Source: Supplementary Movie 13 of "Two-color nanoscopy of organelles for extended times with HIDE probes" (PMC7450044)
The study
The authors develop small-molecule, lipid-based fluorescent probes, assembled inside living cells by two non-interfering click reactions, and test whether they can be used to film two organelles at once by STED microscopy, including in primary cells that are hard to transfect.

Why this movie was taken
It is an additional example from the primary-cell experiments. Living human umbilical vein endothelial cells (HUVECs), with no drug or genetic treatment described, were labelled for plasma membrane (red; DiI-N3 + SiR-DBCO) and endoplasmic reticulum, ER (green; Cer-TCO + Yale595-Tz). Yellow is where red and green overlap in the image. Single merged panel, STED at 37 °C, spectrally unmixed and slightly blurred. One frame every 2 s; printed clock (min:s) runs from 00:00 to 01:24. Scale bar 1 µm. Three white arrows are drawn on the frames; the movie's description does not say what each marks.

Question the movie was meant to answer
How are the plasma membrane (including filopodia) and the ER positioned relative to each other, and how do their positions and signals behave over time?

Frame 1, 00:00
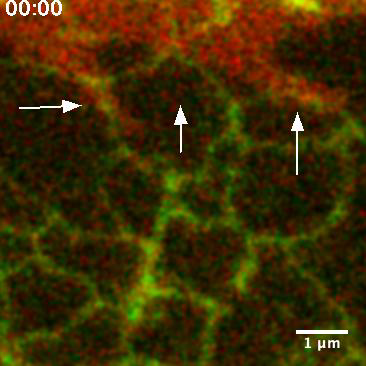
The endothelial ER forms a network of thin tubules that reaches tapered projections of plasma membrane, most likely filopodia extended by a neighbouring cell. From other work, reticulons curve ER tubules and atlastins fuse them (PMC5021524), while kinesin-driven sliding and growing microtubule tips move them (PMC7090928). Tethers hold some ER about 20 nm from its own cell's plasma membrane for lipid transfer and calcium entry (PMC7387695). Here a ceramide-based probe marks the ER and a DiI-based one the plasma membrane, so the movie can test whether the two move together.

At the start, the ER is an intact, open network: tubules meet at junctions around polygonal gaps about 1–2 µm wide, with thicker nodes that may be small sheets or bundled tubules. Plasma membrane label fills a broad band, from which two projections leave: one past the left arrow, about 0.7 µm wide, and one along the right arrow, about 0.5 µm wide. Membrane over the network is far dimmer, so the network probably belongs to a second, weakly labelled cell; the movie's deposited description reports filopodia of one cell meeting ER of another. ER lies against both projections and arches between them at the middle arrow. Overlap shows proximity only: the second cell's own plasma membrane should lie between, and axial blur could add apparent overlap.

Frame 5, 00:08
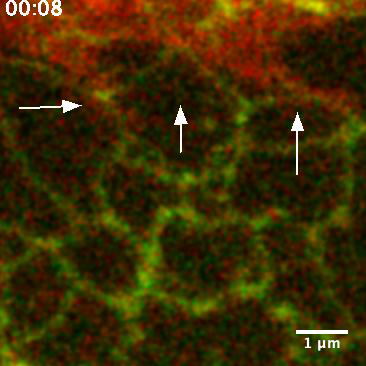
The ER network is remodelling within seconds, while the filopodia beside it keep their position and outline. The clearest change is at the centre of the network. A thick tubule that ended blindly bows outward as its attached end shifts by roughly 0.4 µm, while its tip stays nearly in place; its link to the right-hand junction is lost by 00:04. Between 00:04 and 00:06 the neighbouring tubule loses the branch that led away from this polygon, and by 00:08 its remaining part runs almost to the tip, nearly closing the polygon. This could be the start of atlastin-type fusion, but the signal is not clearly continuous, and the lost branch may have retracted, broken or left the focal plane. Toward the left, tubules also realign and change the shapes of several gaps.

This contrast suggests that motor or cytoskeletal forces act locally on ER tubules, rather than the whole cell moving. An ER junction stays on the side of the left filopodium, a tubule runs along the border of the right one, and the arch between them persists. The ER thus holds its places next to the filopodia while rewiring behind them, though attachment is not shown. Both probes remain readily visible.

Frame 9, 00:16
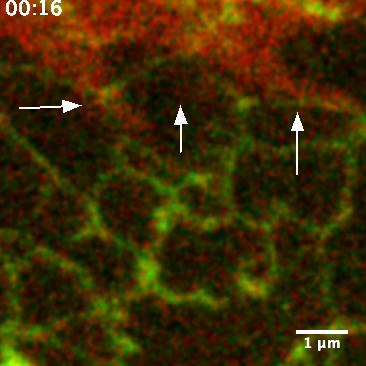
The ER keeps rewiring by sliding and connecting tubules, while the filopodia hold their outline. Above the large central polygon, two neighbouring tubules are linked by a bridge that strengthens by 00:10 and is thickest at 00:16, enclosing a gap of about half a micrometre. Atlastin-type fusion is a plausible cause, although a link moving into focus could look the same. To the left, a compact node forms by 00:12, then draws out into a short tubule with branches at both ends, as if one junction had separated into two under tension, probably from motors or the cytoskeleton. The thick tubule between these sites shortens into a compact node with a thinner connection above, suggesting that ER membrane is being redistributed. The near-closure noted earlier has not become fusion: the blind tip still ends short of its neighbour.

The ER junction on the side of the left filopodium persists, and a tubule follows the border of the right filopodium throughout, clearest from 00:10 to 00:14. Proximity to both filopodia is therefore sustained while the rest of the network rewires, but an attachment is not proven.

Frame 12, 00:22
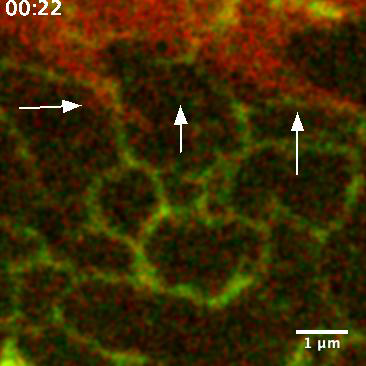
The ER closes the large central polygon and reorganises its links behind the filopodia, which stay in place. The blind tubule tip reaches its neighbour by 00:18–00:20, and by 00:22 the two form one continuous, thick, bent tubule. Persistence over successive frames makes atlastin-type fusion more likely than at 00:08, although content mixing is not tested and tight apposition remains possible.

Closure is matched by loss elsewhere. The long tubule on the left no longer reaches its junction by 00:20, through detachment or defocus, and the small gap above the polygon opens as its bridge fades, so that link was short-lived. The compact node spreads into a thinner segment between two junctions, consistent with tension redistributing membrane.

At the left filopodium, a tubule becomes clear by 00:20, running from the filopodium's side back into the network, while another follows its upper border at 00:22. The ER therefore keeps a junction on this filopodium while rewiring behind it, possibly through an anchor to its own cell's plasma membrane underneath, though none is resolved.

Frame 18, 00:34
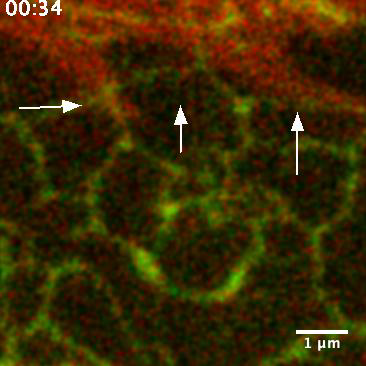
The ER thins the central polygon's wall on the upper-left side while keeping the closure made at 00:18–00:22, so links differ in stability. The lower tubule stays continuous through 00:34; it is bent to a corner at 00:24–00:28, then rounds into a smooth curve, which strengthens the case for fusion. The wall shared with the smaller polygon thins sharply by about 00:30, leaving two compact, intense nodes. Membrane probably drew into the nodes; a break is possible, but faint signal remains between them.

Further left, the side link to the lower node thins at 00:24 and is lost by 00:26. The neighbouring loop rounds up, then its far wall fades from 00:32. On the opposite side, a branch below the right-hand junction, already visible at 00:16–00:20, is clear again at 00:26.

ER still arches between the two filopodia, clearest at 00:26 and 00:32, and meets the side of the left filopodium, though less strongly from about 00:32. The tubule along the right filopodium also dims after 00:30. Contact with the filopodia thus outlasts most links behind them, and both probes remain usable.

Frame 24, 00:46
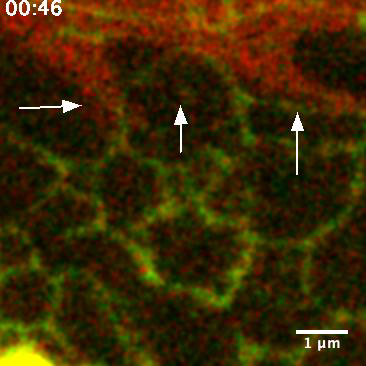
The ER moves its meeting place on the left filopodium from the side to the tip, while the filopodium itself stays put. The junction that had sat on the filopodium's side fades from about 00:36 to 00:44, and by 00:46 a tubule instead leaves from near the tip. ER probably slid along the filopodium, or one attachment was lost while another lasted. ER still arches between the filopodia, clearest at 00:38–00:42, so the association outlives any single junction.

Deeper in the network, the thinned upper-left wall of the central polygon fills again by 00:40–00:42, through membrane return or refocusing. The lower tubule, a smooth arc until 00:40, is drawn into a corner from 00:42 that is close to a right angle at 00:44. A motor or attachment probably pulls at one spot, though none is resolved. On the left, a neighbouring tubule links to the junction below the left arrow at about 00:38; that link fades by 00:46, when the tubule meets the polygon's lower junction.

An intense body saturates both channels at the edge of the field from 00:42, where a smaller spot had shown at 00:14–00:30. It may be a lipid-rich vesicle or probe aggregate; its overlap is not evidence of ER–plasma membrane contact.

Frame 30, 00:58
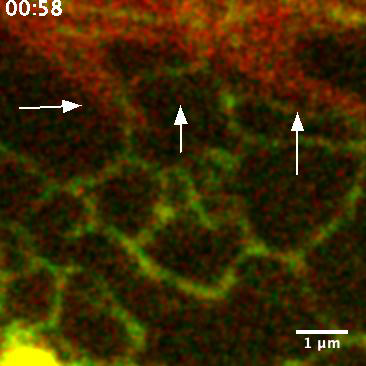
The ER releases the sharp corner in its central polygon and then pulls the ring out of shape again, while the filopodia keep their position. By 00:48 the lower wall is a smooth arc, so whatever deformed it had let go within about 2 s, as expected of a transient motor pull. The wall angles again from about 00:52–00:54, and by 00:58 its left part is nearly straight. The link to the right-hand junction strengthens from 00:50–00:52 and that junction shifts toward the polygon, consistent with tension shared through the network. A gap appears in the upper-right wall at 00:58, too recent to call a break.

The link below the left arrow is visible at 00:48 and clear at 00:58, alongside the connection to the polygon's lower junction, so this part of the ER holds both links at once.

A tubule runs from the tip of the left filopodium into the network throughout, strongest near 00:56, and the arch between the filopodia persists, flattening from about 00:52. ER thus remains gathered at the same filopodia as its own shape changes, which suggests a lasting association, although the frames cannot show what holds it there.

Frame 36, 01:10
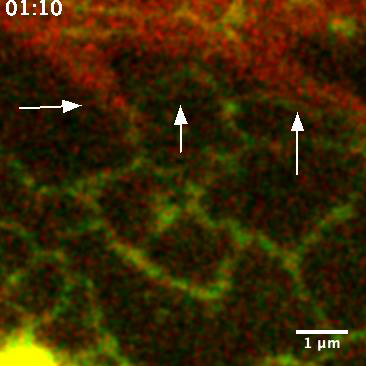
The ER repairs one side of the central polygon while losing continuity on the other. The upper-right wall is continuous again by 01:00, so the gap at 00:58 was transient. From 01:02–01:04 the link between the upper-left node and the lower tubule becomes faint, through detachment, thinning or defocus. The lower wall is most sharply kinked at 01:00–01:04 and opens toward a smooth arc by 01:08, another pull-and-release probably driven by a motor or brief attachment. By 01:10 the upper-right wall and right-hand junction lie along one nearly straight line, consistent with shared tension. The branch below that junction, weak at 00:58, is strong again at 01:00 and runs further outward by 01:06.

Beside the intense body, a tubule that lay loose at 00:58–01:02 gives way by 01:04 to one hooked onto the neighbouring loop; it may have swung across and joined, though a different tubule could have entered focus.

The filopodia hold their place. A tubule still leaves the tip of the left one, ER arches between them most clearly at 01:04, and it traces the border of the right one at 01:10. Signal from both probes is slightly lower than at the start, a gradual decline rather than a sudden loss.

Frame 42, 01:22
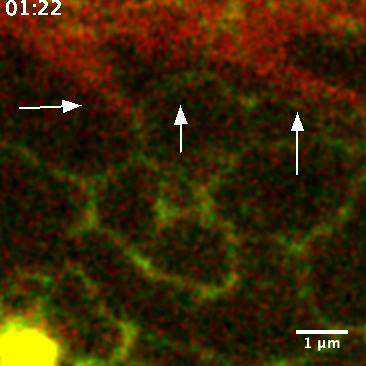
The ER slackens and then seems to lose the link between the central polygon and the right-hand junction. That link, almost straight at 01:10, bows into an arch by 01:14, so tension along it had dropped. It is still visible at 01:18 but faint or absent at 01:20–01:22, through detachment, thinning or defocus. On the opposite side, the ER pulls a crooked stretch above the lower tubule into a straight segment meeting it at a three-way junction, clear at 01:12 and again at 01:20. The polygon's top wall fills in from 01:18 between its two upper nodes, probably by reconnection, while its left side stays faint or open.

ER arches between the two filopodia through most of this interval, most completely at 01:16–01:18, and a thinner, dimmer tubule still runs from the tip of the left filopodium into the network. Both filopodia hold their place and taper. This favours a recurrent ER position at these filopodia, though what holds it there is not resolved. Fine tubules near the filopodia are now dim; both labels decline slowly, so gradual bleaching or focus drift is likely and lost links there should be read with care.

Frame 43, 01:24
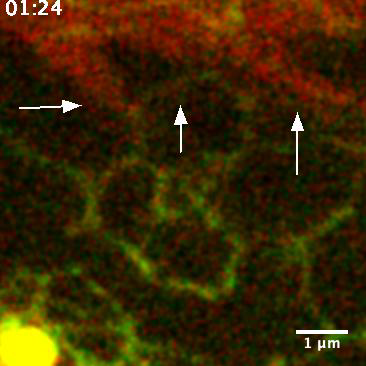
The ER keeps remodelling to the last frame. The two nodes above the central polygon draw out into slender tubules, one upright and one oblique, and the top wall between them thins again, so the reconnection suggested at 01:18–01:22 looks tentative. To the left, ER now forms a nearly continuous arch from the neighbouring junction to the upright tubule, by reconnection or return to focus. The right-hand junction's outer branch goes from wavy to almost straight, probably under renewed tension, while its link to the polygon stays absent or faint. The lower wall keeps its course, with a weak spot too brief to call a break.

The ER arch between the filopodia is faint but traceable, and a tubule still meets the tip of the left filopodium. Over 84 s, the ER rewires within seconds, while the filopodia shift by less than about 0.1 µm. ER stays close to the left filopodium throughout, first at its side and later at its tip, so the association is more lasting than the links behind it. ER contrast is about a fifth lower than at the start and plasma membrane contrast about a seventh, yet both stay readable. Direct contact remains unproven.

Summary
One endothelial cell's ER appears to meet filopodia of a neighbour, and it keeps that meeting place while rewiring within seconds. A strongly labelled plasma membrane band sends out two tapered projections, at the left and right arrows, over a dimmer area with the ER network, probably a second cell. The projections shift by less than about 0.1 µm in 84 s. From other work, motors and microtubule tips pull ER tubules (PMC7090928), and atlastins fuse and reticulons curve them (PMC5021524); none is labelled here. A blunt tubule tip reaches its neighbour by 00:18–00:22, and the resulting lower wall of the central polygon lasts to 01:24, so fusion is likely. Other links are shorter-lived: the polygon's upper-left wall thins at about 00:30, refills by 00:40–00:42 and is faint again from 01:02–01:04. The lower wall is pulled into a corner at 00:24–00:28, 00:42–00:46 and 01:00–01:04, relaxing in between. The right-hand link is lost by 00:04, returns by 00:46–00:52 and is faint or absent from 01:20. Some losses could be defocus.

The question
The movie answers much of it. ER stays beside the left filopodium throughout: its junction sits on the filopodium's side until about 00:36, then fades, and from 00:46 a tubule meets the tip instead. ER also arches between the filopodia and borders the right one, dimming late. The filopodia hold still while the ER rewires, so the association is lasting but not rigid. This fits the deposited description, which reports persistent interactions between filopodia of one cell and ER of another. If so, the second cell's own plasma membrane lies between, and ER–plasma membrane tethers, which span about 20 nm (PMC7387695), could act only on that membrane. Axial blur leaves contact unproven. Between start and end, ER contrast falls by about 19% and plasma membrane contrast by about 14%, gradually; both stay readable, and bleaching cannot be separated from focus drift.

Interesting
First, the polygon's lower wall deforms and recovers within seconds without a lasting break. A motor may grip it briefly, or a passing organelle may push it. I am confident of the shape changes, not the cause. Imaging microtubules and lysosomes alongside ER, with and without nocodazole, would separate these.

Second, an intense body saturates both channels from 00:42 and its visible part grows to 01:24, after a smaller spot at the same field edge at 00:14–00:30. It could be an endolysosome or lipid-rich vesicle that took up both probes, or a probe aggregate. Its presence is certain, its identity a guess. LysoTracker, a lipid-droplet dye and single-probe controls would test this.

Third, the brighter ER tubules carry signal in the plasma membrane channel throughout, in a nearly constant proportion to their ER signal. That argues against probe moving steadily into the ER during the movie; residual crosstalk, or probe that reached the ER before filming, would fit. Single-label cells, with each cell of a pair labelled differently, would decide, and would also confirm which cell owns the filopodia.

